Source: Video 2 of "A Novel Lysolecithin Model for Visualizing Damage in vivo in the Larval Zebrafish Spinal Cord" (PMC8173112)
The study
The authors inject a small volume of lysolecithin, a compound used in mammals to make demyelinating lesions, into the spinal cord of living, anaesthetised zebrafish larvae, and use time-lapse imaging to follow glia, myelin, axons and immune cells.

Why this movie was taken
It is part of the work on macrophages and microglia (professional phagocytes) in this model. The larva is Tg(mbp:egfp-CAAX);Tg(mpeg1:mcherry), injected with lysolecithin at 4 days post-fertilization. Green is membrane-tethered GFP in mbp+ oligodendrocytes (myelin membrane); red is cytosolic mCherry in mpeg+ cells (macrophages/microglia). Single panel, lateral view of the spinal cord; the paper's figures place anterior left and dorsal up. The yellow box marks the injection site, at the right edge; pink arrowheads point to mpeg+ cells. Spinning-disk confocal, one image every 6 min, stated as 2 to 10 h post-injection, played at 10 fps; no clock is visible in the two frames supplied. Scale bar 25 µm. No control larva is shown.

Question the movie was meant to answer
How do mpeg+ phagocytes behave around the injected region, and what, if anything, happens to the mbp+ membrane over the same hours?

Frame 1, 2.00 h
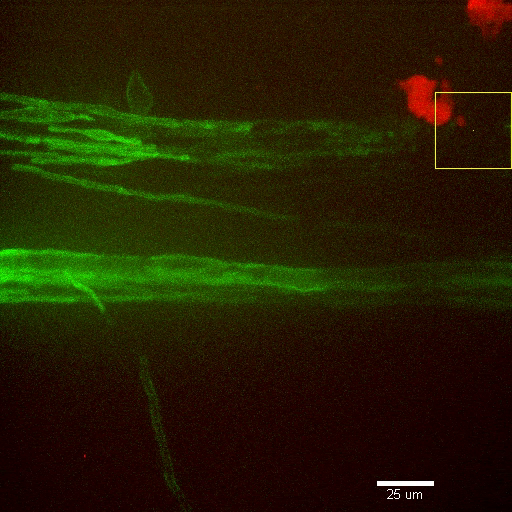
Oligodendrocytes in the larval spinal cord wrap axons in segments of membrane, insulating them for fast conduction, and at this age they are still adding myelin. Membrane-tethered GFP marks their sheaths in a dorsal and a denser ventral tract. It also outlines what is probably an oligodendrocyte cell body on the dorsal tract. The thin strand leaving ventrally is probably a motor nerve with mbp+ Schwann cells.

Lysolecithin is a detergent-like lipid that disrupts membranes, and in mammals myelin is lost where it is injected. Phagocytes normally survey tissue and engulf debris, so the experiment asks whether mpeg+ cells clear damaged myelin here and whether sheaths farther away change.

Two hours after injection, the system already looks like a graded lesion. Away from the site, dorsal sheaths are continuous, some with swollen stretches. Closer in, they become faint and beaded, and almost no dorsal mbp+ membrane remains in the injection box. The ventral tract also dims toward that end but persists. Damage is the likely cause, although uneven myelination or focal depth could contribute without a pre-injection view.

One compact, lobed mpeg+ cell overlaps the box edge, with small mCherry+ fragments or processes beside it, and another lies dorsally. Their position suggests recruitment, but arrival was not seen, and neither contains evident GFP.

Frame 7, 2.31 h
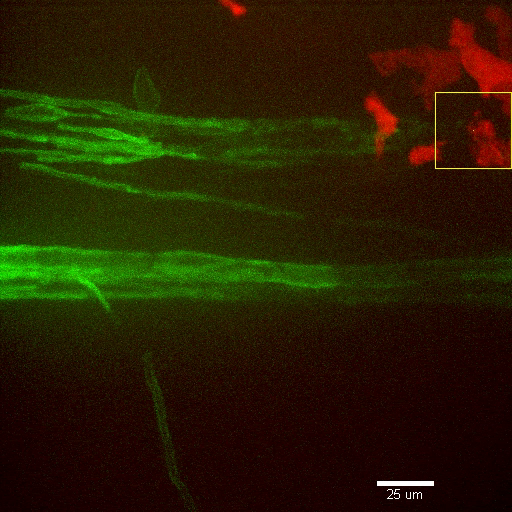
Phagocytes gather around the lesion while a dorsal sheath far from it begins to swell. Over six imaging intervals, the one or two mpeg+ cells in view become a loose group above and inside the injection box. Their area near the site roughly doubles, although it rises and falls between images, so cells are also moving out of view or focus. The cell at the box edge first probes: mCherry+ extensions cross the box, disappear from it, then reach in again while its rounded body stays nearby, so the small pieces noted earlier were probably its processes. In the latest frame separate elongated bodies lie along the dorsal tract, one over its beaded end.

Such reshaping implies active actin-driven migration, probably guided by signals from damaged cells. Injury alone could attract them, because transecting the larval cord draws in both macrophages and microglia (PMC6220182), and mpeg cannot distinguish the two.

Under the uppermost dorsal strand, well over 100 µm from the injection, a faint spindle of mbp+ membrane becomes a clear-rimmed hollow about 25 µm long by 2.2 to 2.3 h. This looks like myelin swelling without any phagocyte nearby, though a small focus change could sharpen it. Other sheaths barely change, so much of the dorsal deficit preceded this gathering. Overlap with beaded membrane shows proximity, not engulfment.

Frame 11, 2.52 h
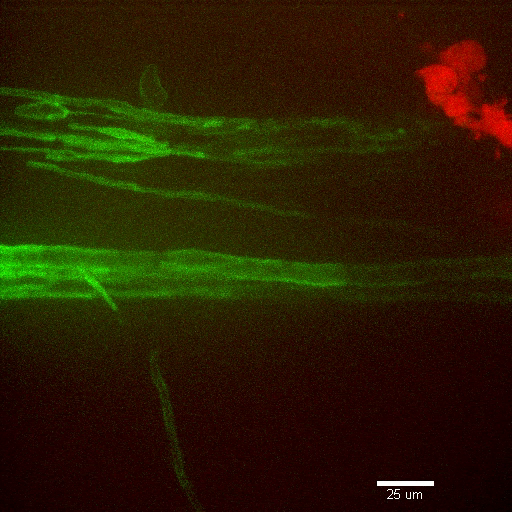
Phagocytes are exchanging rapidly at the lesion rather than simply piling up. The spread of mCherry+ cells around the dorsal tract gives way within four imaging intervals to a compact, lobed cluster at the injection site. One mCherry+ cell, possibly the elongated one seen earlier, appears over the tract farther from the site, stays for two images, then leaves the view or focal plane.

At the lesion edge, a curved cell repeatedly extends and withdraws processes into the injected tissue. By now, rounded and ragged mCherry+ bodies form a chain reaching into it, although overlapping cells cannot be told from lobes of one cell. This looks like searching, probably steered by local damage signals.

The visiting cell leaves the mbp+ membrane beneath it in place, and the beaded strands nearby persist. Contact has therefore not produced visible clearance, and no GFP+ fragment is seen inside a phagocyte, though small or quenched debris could escape detection. The swollen sheath far from the lesion keeps its hollow outline, and its rim brightens at the end facing the lesion, still with no mpeg+ cell beside it.

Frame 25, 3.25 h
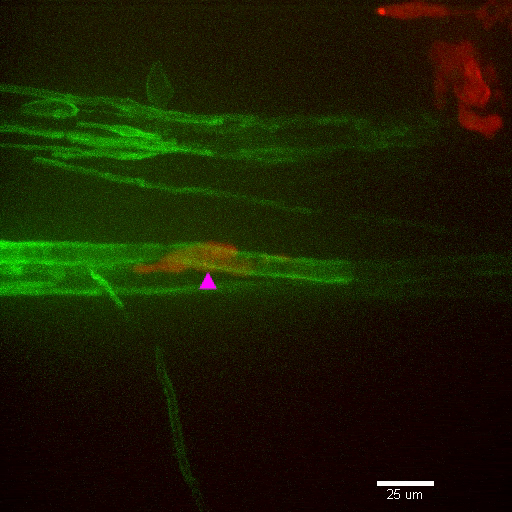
An mpeg+ phagocyte is now travelling along the cord toward the lesion, using the ventral tract as its route. It enters from the side away from the injection and sends thin mCherry+ extensions ahead between the mbp+ strands. Their tips advance about 35 and then 27 µm per imaging interval, roughly 5 to 9 µm per minute if images are 4 to 6 minutes apart. The rear then pulls forward about 50 µm in the last interval, leaving a compact body. This reach-then-retract cycle suggests actin-driven protrusion followed by actomyosin contraction, with the cell probably squeezing between sheaths and following a damage signal. It is several times faster than spinal microglia, which averaged 1.5 µm per minute when surveying and 2.7 when responding to dying neurons (PMC4553390).

A second mCherry+ cell settles beneath the dorsal sheaths for three images, then is gone by 2.94 h, another brief visit. At the lesion, the cluster keeps reshaping, sending lobes toward the injection site, while elongated cells appear dorsally.

The ventral tract remains continuous, though gaps between its strands look wider behind the migrating cell; sheath displacement or a focal shift could explain this. The beaded dorsal membrane also persists, so passage and contact still do not demonstrate myelin uptake.

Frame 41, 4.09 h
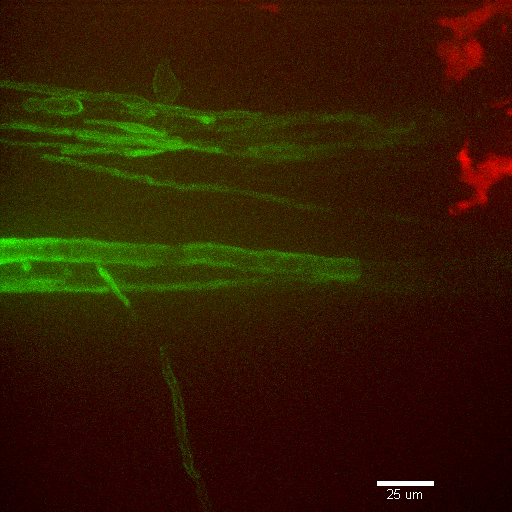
Phagocytes keep crossing the cord while the distal dorsal myelin starts to swell in more places. The ventral traveller reaches the lesion side quickly: its body lies about 75 µm farther on in the next image, past the bright sheaths, and only a trace remains at the edge of view by 3.57 h. One interval of 4 to 6 minutes makes this very fast, so crawling along an easy path beside the axons is likely, but a second cell cannot be excluded.

At the dorsal lesion edge, an mpeg+ cell first sends a thin process ventrally, then stretches behind it. By the latest frame a branched cell lies between the two tracts, probably the same cell with its rear pulled forward. Another branched cell, probably arriving from dorsal tissue, spans the dorsal sheaths at 3.83 h. A similar cell lies over the tract nearer the lesion one image later and is then gone, so this visit also headed lesionward.

The dim break in the ventral tract was already present at 2.00 h, so it is probably a gap between neighbouring sheaths rather than damage by the traveller. Dorsally, a second small hollow and a bright swelling now mark the uppermost strand, in the stretch that the branched cell crossed. The swelling predates that crossing, so contact did not start it. No GFP uptake is evident.

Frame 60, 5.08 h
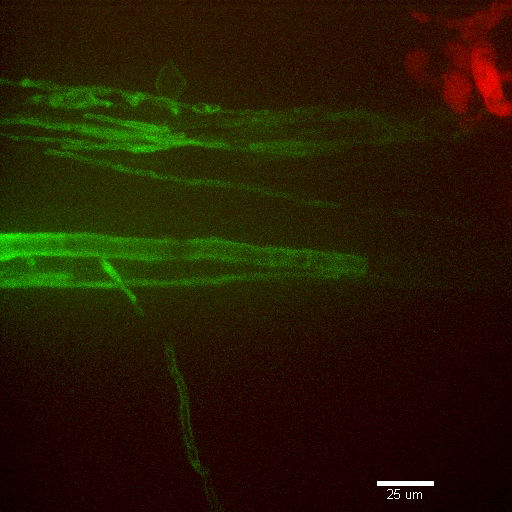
Myelin membrane on the dorsal tract is now breaking up well away from the phagocytes. The uppermost mbp+ strand, with only isolated swellings until about 4.4 h, becomes beaded by 4.6 h, and then forms rings and irregular blebs, roughly 100 µm or more from the injection site. The hollow sheath just beneath it loses its smooth rim and turns granular. Sheaths lower in the dorsal tract and in the ventral tract stay continuous, arguing against a simple focus change. This looks like swelling and vesiculation, perhaps from spreading lysolecithin, calcium entry or injury to the wrapped axon; light damage is also possible without a control. In lysolecithin-treated mammalian tissue, swellings can affect myelin while the axon looks unchanged (PMC7618902). No mpeg+ cell is seen on this stretch as it changes, although one crossed it earlier, so the change probably does not require ongoing phagocyte contact.

At the lesion, the deep advance noted earlier was transient. Phagocytes come and go between the tracts, while an elongated dorsal cell extends a thin process ventrally, withdraws it, then spreads a branched foot at the faint dorsal end. By 5.08 h, rounded bodies are again gathered dorsally, without evident GFP uptake.

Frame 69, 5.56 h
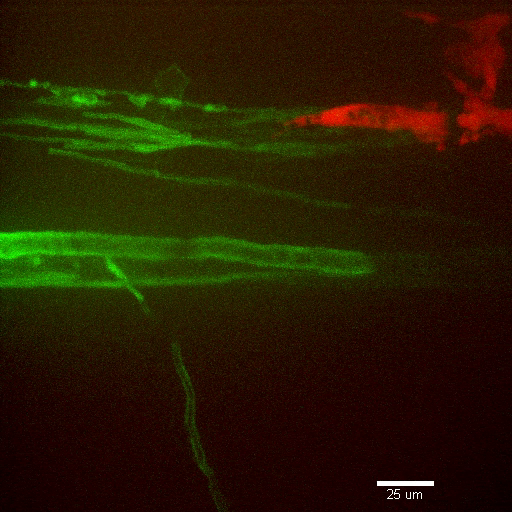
A phagocyte now leaves the lesion cluster and crawls back along the dorsal tract, toward surviving myelin, then recoils. An mpeg+ process first plants a small foot on the faint dorsal end, then a thin bridge links it to a body at the injection edge. The body flows in behind a branched front, which advances about 60 µm in two imaging intervals, until by 5.50 h its tip lies within roughly 5 µm of the nearest bead of the damaged strand. One image later the front is about 30 µm back toward the lesion. This fits actin-driven protrusion followed by retraction, though two overlapping cells could have contributed. A second mpeg+ cell follows to the lesion edge.

Dark, rounded pockets in the crawling cell exclude cytosolic mCherry, so they are probably vacuoles, possibly phagosomes. Their contents are unknown; GFP from sheaths above or below could mimic uptake.

Farther away, the damaged uppermost strand changes from open rings to compact bright beads, suggesting that vesiculated membrane is collapsing or condensing. The beads are already compact when the phagocyte's front comes near, so this step also proceeds without visible contact. Neighbouring sheaths and the ventral tract remain continuous.

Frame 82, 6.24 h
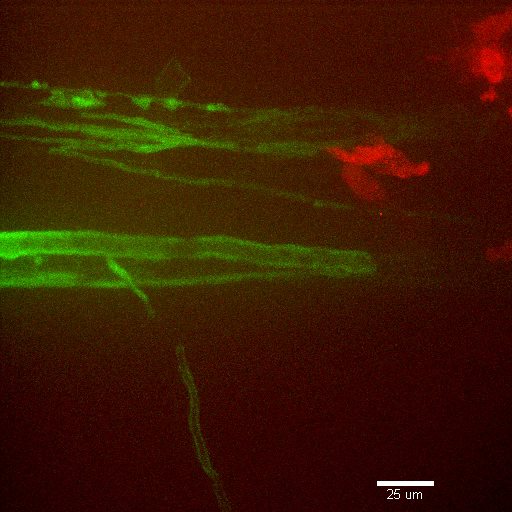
Phagocytes now patrol the surviving dorsal myelin in repeated forays, and one of them visibly bends its sheaths. The crawling mpeg+ cell is gone from the tract by 5.61 h, leaving only a short foot at the lesion edge. By 5.76 h an elongated cell, the same one or another, has a forked front that appears to touch the nearest beads of the damaged strand, which formed beforehand.

In the next image (by 5.92 h) a branched mpeg+ cell reaches down from dorsal tissue and spreads across the sheaths, one arm running along them, while another cell probes from the lesion. Where its body lies, the converging tips of the dorsal sheaths are pushed aside by several micrometres and curve around it. They are back in line one image later, when what is probably the same cell has moved toward the lesion. The phagocyte therefore probably squeezes between sheaths and displaces them elastically, without cutting them. By 6.24 h this cell has contracted below the dorsal sheaths, nearer the lesion.

Sheaths and beads remain after these visits, so contact has not caused visible clearance. Some roaming may be ordinary surveillance, since spinal microglia patrol uninjured larval cords too (PMC4553390). Faint GFP edging the elongated body could be picked-up membrane, but overlap with a sheath is as likely.

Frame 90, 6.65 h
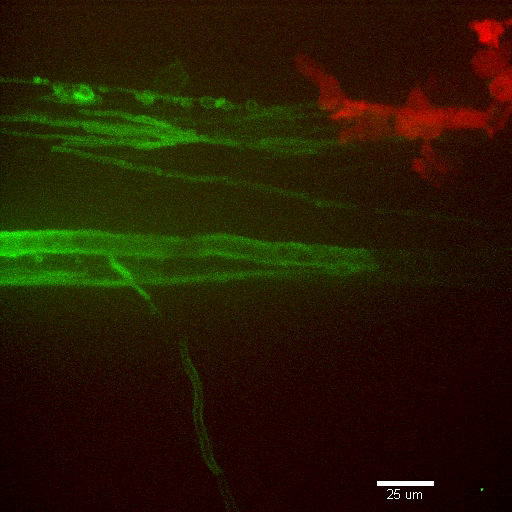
The damaged uppermost myelin strand is vesiculating again, while phagocytes make faster forays beneath and beside it. An mpeg+ cell, probably one of those at the lesion end, stretches along the dorsal sheaths by 6.44 h, its front roughly 75 µm farther out than one interval before. A second cell curls around a dark notch nearer the lesion. The notch could be a phagocytic cup, but a fold or vacuole would look similar. Both are gone from the tract by 6.50 h, and by 6.65 h a branched mCherry+ chain, perhaps several cells, reaches out from the cluster.

The bright mbp+ patch opens into a ring by 6.50 h, and by 6.60 h small rings extend along the strand toward the lesion. The earlier condensation was therefore not an endpoint; membrane probably keeps swelling and resealing. The outreaching cell passed close by beforehand, so contact might contribute, though a focal shift could expose existing vesicles. Neighbouring sheaths persist, with no clear GFP uptake.

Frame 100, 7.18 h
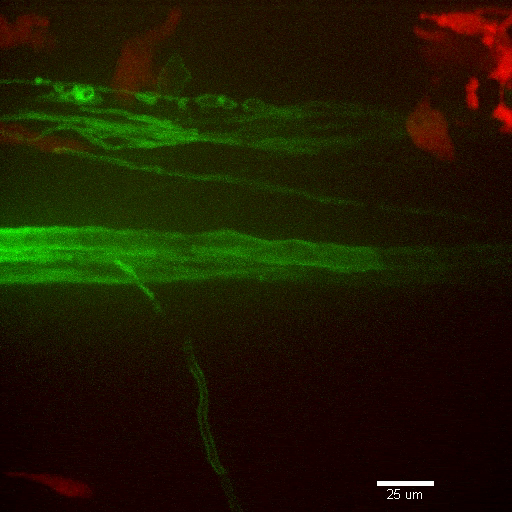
Phagocytes now reach the surviving dorsal myelin from several sides, and one again pushes a sheath aside. The foray from the lesion ends first: an elongated mpeg+ cell stretches over the sheaths at 6.76 h, but by 6.92 h only a compact cell remains at their faint end. It holds that position through 7.18 h, extending and withdrawing a short lobe, as if surveying locally while the cluster shifts dorsally.

Farther from the lesion, an mpeg+ cell slips beneath the dorsal sheaths by 7.18 h, and a strand that was nearly straight at 7.02 h now bows dorsally by about 6 µm around its tip. This second bending, at a different place and again exactly where a cell has arrived, strengthens the case that phagocytes deform myelin by squeezing between sheaths. The strand is bent, not visibly removed.

Another cell abuts the vesiculated strand, whose rings persist. An elongated cell well ventral of the tracts is probably a peripheral macrophage. The faint lesion-side continuation of the ventral tract, nearly invisible since about 4 h, reappears as focus shifts between 6.8 and 7.0 h, so at least part of that mbp+ membrane had not been lost.

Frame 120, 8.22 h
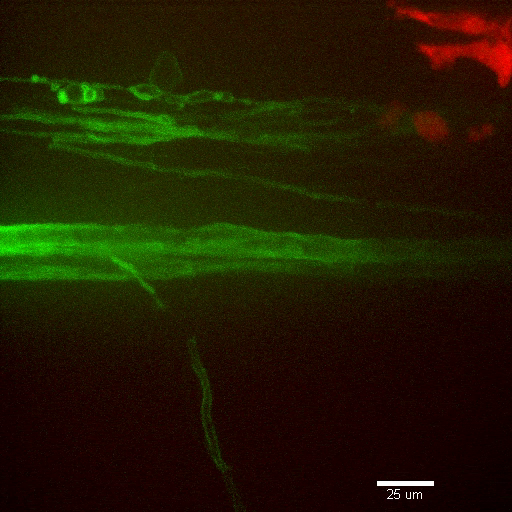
Phagocytes now cross between the two myelin tracts, then briefly vacate both, while the damaged dorsal myelin keeps swelling. An mpeg+ cell, probably the one seen beneath the dorsal sheaths, lies between the tracts at 7.33 h, stretches into the ventral tract by 7.54 h, and reaches its ventral border near the nerve exit by 7.70 h. It probably squeezes through soft tissue by actin-driven protrusion. The bowed strand is straight again by 7.33 h, one image after the bend, which supports elastic displacement rather than myelin loss.

Near the lesion, a branched phagocyte spreads over the fading dorsal sheaths at 7.70 and 7.86 h. Farther away, a cell pushes two arms up into the dorsal sheaths at 7.91 h, in one image only. Both tracts are free of mCherry+ cells at 8.07 h, but rounded bodies return to the dorsal end by 8.22 h, so surveillance is intermittent.

On the uppermost strand, compact mbp+ patches open into larger hollow rings, some possibly by fusion, and continue to do so after the last visible contact there at 7.54 h. By about 8.1 h a small new ring also forms on a sheath just below, so swelling is spreading to another sheath; an arm lay roughly 10 µm away shortly before, which does not show cause. Sheaths survive these visits, with no clear GFP uptake.

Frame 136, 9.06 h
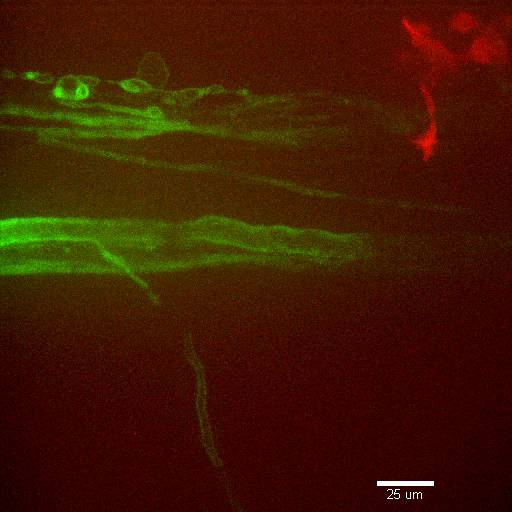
Phagocytes keep working the lesion edge in cycles of retreat and probing, while the residual myelin there outlasts each visit. Rounded mpeg+ bodies leave the faint dorsal end by 8.48 h, and a lobe from the dorsal cluster reaches down to it by 8.64 h, then spreads into finger-like ruffles. By 8.90 h several separate mCherry+ pieces surround the site, and by 9.06 h one thin stalk about 30 µm long ends in a branched foot. This suggests actin-driven protrusions repeatedly sampling injured tissue, though pieces may be cells or processes crossing the focal plane. Farther away, another mpeg+ cell slides beneath the dorsal sheaths at 8.48 h, and one image later only a small mCherry+ part remains among them.

Faint GFP at the dorsal end persists when no phagocyte is there, so it is probably residual membrane rather than cargo.

The uppermost strand stays vesiculated. Small rings now appear farther from the lesion, suggesting spread, but the nerve root and ventral strands also change sharpness, so a focal shift may have exposed them.

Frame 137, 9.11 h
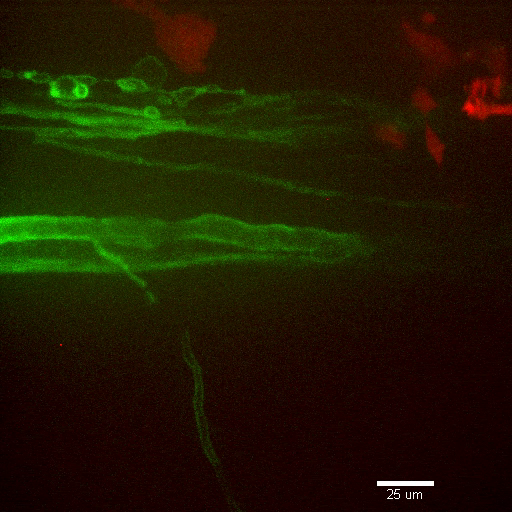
A large mpeg+ phagocyte now reaches the dorsal side of the vesiculated strand, far from the lesion cluster. Absent one interval ago, it has a broad body about 25 µm across, a tail trailing away dorsally and a blunt tip within roughly 10 µm of the strand. It probably crawled in from dorsal tissue or another depth, perhaps as a peripheral macrophage drawn by damaged membrane. Its soft outline suggests it lies partly out of plane, so contact cannot be judged.

At the lesion edge, the long stalk and foot give way to separate mCherry+ pieces, probably a withdrawn or tilted process rather than a fragmented cell. A bright, ruffled cell with dark pockets appears at the injection site; these could be folds or vacuoles.

The mbp+ rings were there before this arrival and persist. One on a sheath just below looks rounder, but refocusing could explain that, and no GFP uptake is evident.

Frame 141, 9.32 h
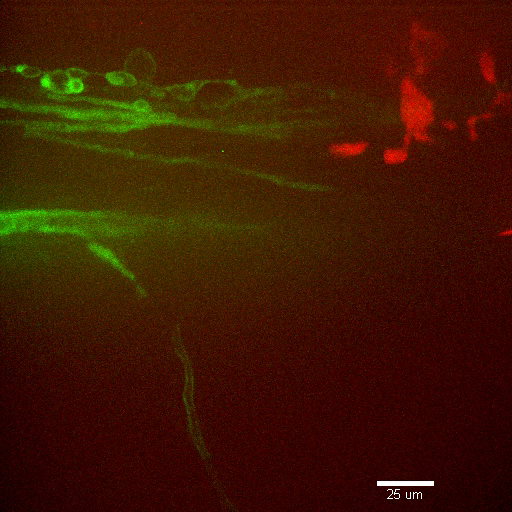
Phagocytes make another push into the lesion edge, and the cell mass now follows the probing front. The pieces there shrink back by 9.16 h, then a thin mpeg+ process reaches ventrally. By 9.27 h it is a continuous arm, roughly 50 µm long, with a foot turned toward surviving myelin. By 9.32 h a broad body occupies the faint dorsal end, with a stalked foot and a separate mCherry+ piece ahead. This fits actin-driven protrusion followed by rear contraction; the piece is probably the earlier foot, linked out of plane. The brighter mCherry is not a cellular response, because the background rises too.

The large cell by the vesiculated strand is gone by 9.16 h, leaving its rings intact, so that visit removed no visible membrane.

The lesion-side ventral tract fades progressively with no phagocyte on it. As the whole tissue drifts and the nerve root changes focus, this is probably defocus rather than demyelination. Toward the lesion end of the vesiculated strand, a dark hollow grows to almost 20 µm long and lifts the strand into an arch. Fluid swelling of a sheath could do this, but so could an unlabelled cell pushing in. No clear GFP uptake appears.

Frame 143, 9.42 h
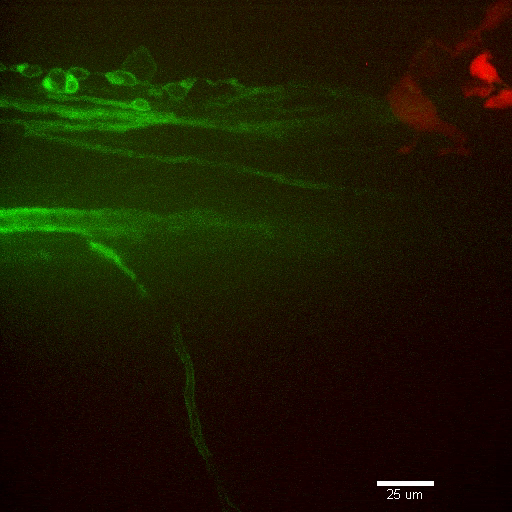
The phagocyte at the lesion edge stops advancing toward surviving myelin and turns its reach back toward the injury. By 9.37 h the mpeg+ cell has rounded up, keeping its stalked foot and a pointed tip toward the sheaths, while the separate piece ahead disappears. By 9.42 h a body there sends a broad process toward the injection site, with small feet beneath. This is probably the same cell repolarising its actin, although its dimmer mCherry could mean a deeper position or a different cell. Bright, compact phagocytes appear at the injection site.

Another elongated mpeg+ cell, roughly 60 µm long, crosses the dorsal sheaths in one image only, leaving them continuous and unbent.

The lesion-side ventral tract stays as blurred as before, so its fading is unresolved here. The uppermost strand stays vesiculated, but one thin ring becomes angular and the large hollow loses its lower border. Because focus elsewhere hardly changes between these images, the hollow is probably opening or emptying, or whatever filled it is moving away. No clear GFP uptake is seen.

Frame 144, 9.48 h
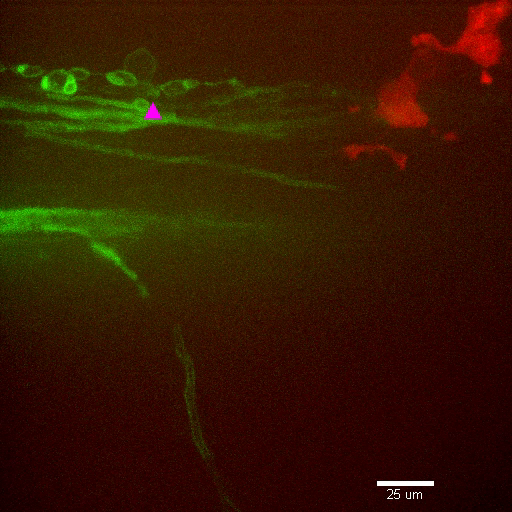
The phagocyte at the lesion edge reverses again, withdrawing from the injury while a process probes back toward surviving myelin. The mpeg+ cell pulls in its broad process, leaving a blunt edge and small mCherry+ pieces along its former path. Beneath the cell, a separate arch about 27 µm long now reaches roughly 25 µm beyond the earlier small foot. This is probably the same process growing by actin-driven protrusion, at about 4 to 6 µm per minute, linked to the body out of plane, though another cell could supply it. The compact phagocytes at the injection site give way to a dorsal mass that sends an arm toward this cell. Brighter mCherry again accompanies a raised background.

The thin mbp+ ring that had become angular is round again, so it did not collapse. The large hollow toward the lesion end of the strand has gone, and the strand over it now lies flat with small beads. It existed for only a few images, so it was either a swelling that emptied or a space briefly held open by an unlabelled cell. An arrowhead marks the dorsal sheaths near the vesicles, but no mpeg+ cell is resolved there and no clear GFP uptake is seen.

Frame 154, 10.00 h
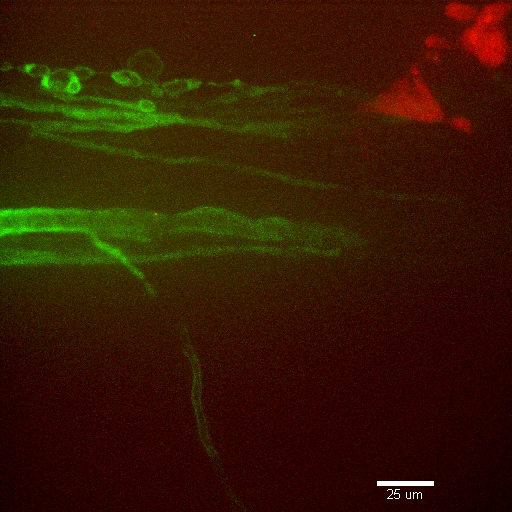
An mpeg+ cell makes one more pass over the vesiculated myelin, while the lesion-edge phagocyte extends and then retracts. By 9.63 h a faint cell overlaps the rings and dorsal sheaths where the arrowhead pointed. By 9.84 h what is probably the same cell lies dorsal to the strand, and it is gone by 10.00 h. At 9.95 h another elongated mpeg+ cell reaches up to the nerve root from ventral tissue, in one image only, probably a peripheral macrophage. The rings survive, so the recording ends without visible clearance there.

At the lesion, the arch shortens, then the body sends down a neck ending in a branched foot at 9.84 h, supporting the idea that such separate pieces are its processes. By 10.00 h it is a broad triangle with one small piece toward the injury, probably after actomyosin contraction.

The ventral tract and a thin strand toward the lesion partly sharpen again, supporting defocus as the main cause of their fading. The tract again shows the wavy outline and mottled interior seen before it blurred, perhaps from sheath swelling, though a different focal plane could expose them. No clear GFP uptake is seen.

